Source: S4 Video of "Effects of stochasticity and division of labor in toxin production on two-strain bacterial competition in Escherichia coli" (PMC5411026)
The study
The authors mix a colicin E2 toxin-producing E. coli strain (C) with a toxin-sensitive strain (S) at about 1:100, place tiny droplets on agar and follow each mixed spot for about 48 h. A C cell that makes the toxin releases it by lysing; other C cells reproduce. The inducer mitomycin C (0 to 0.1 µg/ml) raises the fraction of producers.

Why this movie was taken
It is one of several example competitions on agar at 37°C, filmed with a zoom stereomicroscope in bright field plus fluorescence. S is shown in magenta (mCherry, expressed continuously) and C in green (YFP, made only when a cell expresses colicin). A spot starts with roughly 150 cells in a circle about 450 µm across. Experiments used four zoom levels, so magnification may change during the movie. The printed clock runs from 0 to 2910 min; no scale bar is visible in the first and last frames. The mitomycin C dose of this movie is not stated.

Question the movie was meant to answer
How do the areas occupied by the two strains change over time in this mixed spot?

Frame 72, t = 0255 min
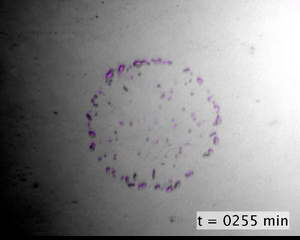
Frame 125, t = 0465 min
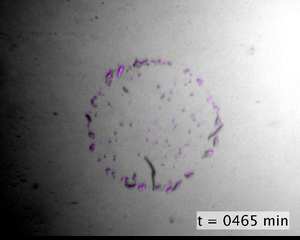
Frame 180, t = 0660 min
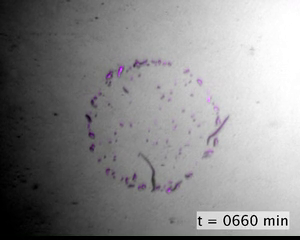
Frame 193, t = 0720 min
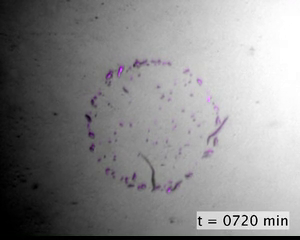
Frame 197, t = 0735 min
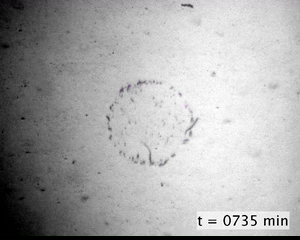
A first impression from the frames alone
The longest late-growing rod has little mCherry and could be a silent C founder rather than an escaping S cell. Seen: while most founders are arrested, this rod grows from about 35 to 150 µm and stays mostly grey, whereas the rod crossing the rim elsewhere and nearby clumps carry mCherry. C is immune and lacks mCherry, and makes YFP only when expressing colicin, so a non-expressing C founder would look like this and would be expected to grow among poisoned S. Its later failure could then be SOS-driven lysis or mitomycin C damage in C. This would change the account from 'C lost very early' to 'C tried to grow and failed'. Against it: no YFP appears, and weak mCherry could be dilution or poor detection.

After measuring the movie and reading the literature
The grey rod began as a magenta dot
One long grey rod grew from a dot that already carried the sensitive strain's red label, so it is most likely a sensitive cell whose label did not keep pace with its growth rather than a hidden toxin producer, although its strain was never tested directly.

The question was whether the long grey rod is a toxin producer (C) that was not switched on, rather than a sensitive (S) cell that outlasted the toxin. No direct test of strain exists here: C has no constitutive marker and the raw channels are not available. What follows concerns one rod.

The description holds. The rod grows from about 38 µm at frame 72 to about 125-145 µm; its mass peaks at 9826 at frame 162 and drops to 5333 by frame 194. Its mCherry per mass is the lowest of 17 objects at frame 132 and of 19 at frame 166 (0.12, median 0.60; rim rod 0.41-0.46). No YFP appears in 27 of 27 sampled frames; the same measure finds the C clone in S3.

The silent-C reading fails at the start of the rod's life. The rod traces back to an isolated dot that is magenta at 8 of 8 early time points, in the 78th-94th percentile of founders. A lone C cell has no mCherry. The two cells circled as C in S2F Fig, which shows this spot, have almost none, and the rod's founder is not circled. The dot is also no heavier than the circled central C dot, so nothing suggests a pair.

Grey rods occur elsewhere. In S1, at the same dose, 2 of 33 objects at frame 94 are rods just as grey. S1 ends with no visible non-magenta sector, and the legend says its C cells died; by inference these rods are S, but both were overrun by neighbours, so their own colour never proved it.

The cause is untested. mCherry matures in about 70 min in this S strain and the rod first doubled in about 60 min, so dilution is expected. But mCherry did not recover during 210 min of slower growth (745 to 666), and S3 microcolonies grew without all turning grey (median 0.33 of 40). Lower synthesis in a damaged cell must be added. Filamentous sensitive cells near colicin E2 producers are already described.

The fading is real, but the one other fading clump lies beside a circled C and faded earlier, so it does not tell S from C lysis.

A doublet stays open at about 8%: close cells are not resolved, and the colour stays at the founder spot. It needs a third C in about 150 cells at that place.

Conclusion: a real grey rod, probably S (about 90% in all; about 78% with a diluted label). It gives no reason to change the account that C was lost early. Since 26-36% of founders show almost no mCherry in this movie, missing red alone is weak evidence for C here.

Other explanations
1. S cell with stopped, lost or low mCherry expression (pBAD plasmid): about 12%. For: no recovery in the slow phase; 26-36% of founders show almost no mCherry. Against: this founder is coloured.
2. Unresolved doublet, an mCherry+ S cell beside a silent C cell that made the rod: about 8%. For: colour stays at the founder spot; no recovery; close cells are not resolved. Against: founder mass no larger than a single circled C dot; mCherry falls together with mass when the rod fades (666 to 304; coarse); no YFP; needs a third C in about 150 cells at 1:100.
3. Lone silent C founder, as first proposed: about 1%. Against: founder coloured in 8 of 8 time points and not circled by the authors; the two circled cells have 0.02-0.16 (matched to the movie by landmarks, within a few pixels).
4. Display or codec artefact alone: about 1%. The rim rod of similar width shows colour.
Late fading does not decide between S and C. The rod loses 46% of mass (9826 to 5333) while the rim rod stays near constant (10965 to 10483). One mCherry-bearing clump also lost about a third (3226 to 2036), but mostly earlier (frames 122-142) and it lies next to the circled lower C cell, so it is a weak control.

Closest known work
Nearest opened: PMC4161892 (passages): colicin E2 sensitive cells near producers show little growth and often turn filamentous or lyse in LB and M9-amino acids. Same toxin and response; differs in microfluidic habitat and labels, and does not report label loss. What is left as new is only this rod's low mCherry and its late fading, neither with a tested cause.
PMC5411026 (opened): same spot in S2F, rod visible but not discussed.
PMC3796512 (passages): mCherry matures in 70.3+/-11.7 min in the S strain; liquid culture, no rods.
PMC4353708 (keyword passages): heterogeneous E2 operon expression in C; nothing found on silent C rods.
PMC7372221 (not opened, abstract opening only): two-colour reporter separating programmed suicide from killing by a rival's toxin.

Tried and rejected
MCherry profile along the rod as proof of a doublet: rejected, chroma values are unchanged over frames 158-166 and nearly so to 170 while the bright field changes. Absence of mCherry as a test for C: rejected, 26-36% of founders have almost none. Faint blue chroma beside the rod as YFP: rejected, codec-noise size. Maturation delay as the whole explanation: rejected, no recovery in the slow phase. The U-shaped clump as a clean S lysis control: downgraded, wrong time and beside a circled C. The lower circled-C site keeps an object that grows (620 to 1467) and gains mCherry late, so it may be two cells; the central circled site fades to near nothing by frame 50. YFP in S1 was not measured: that run returned no output and only its mass table was repeated; no green is visible in S1 by eye.

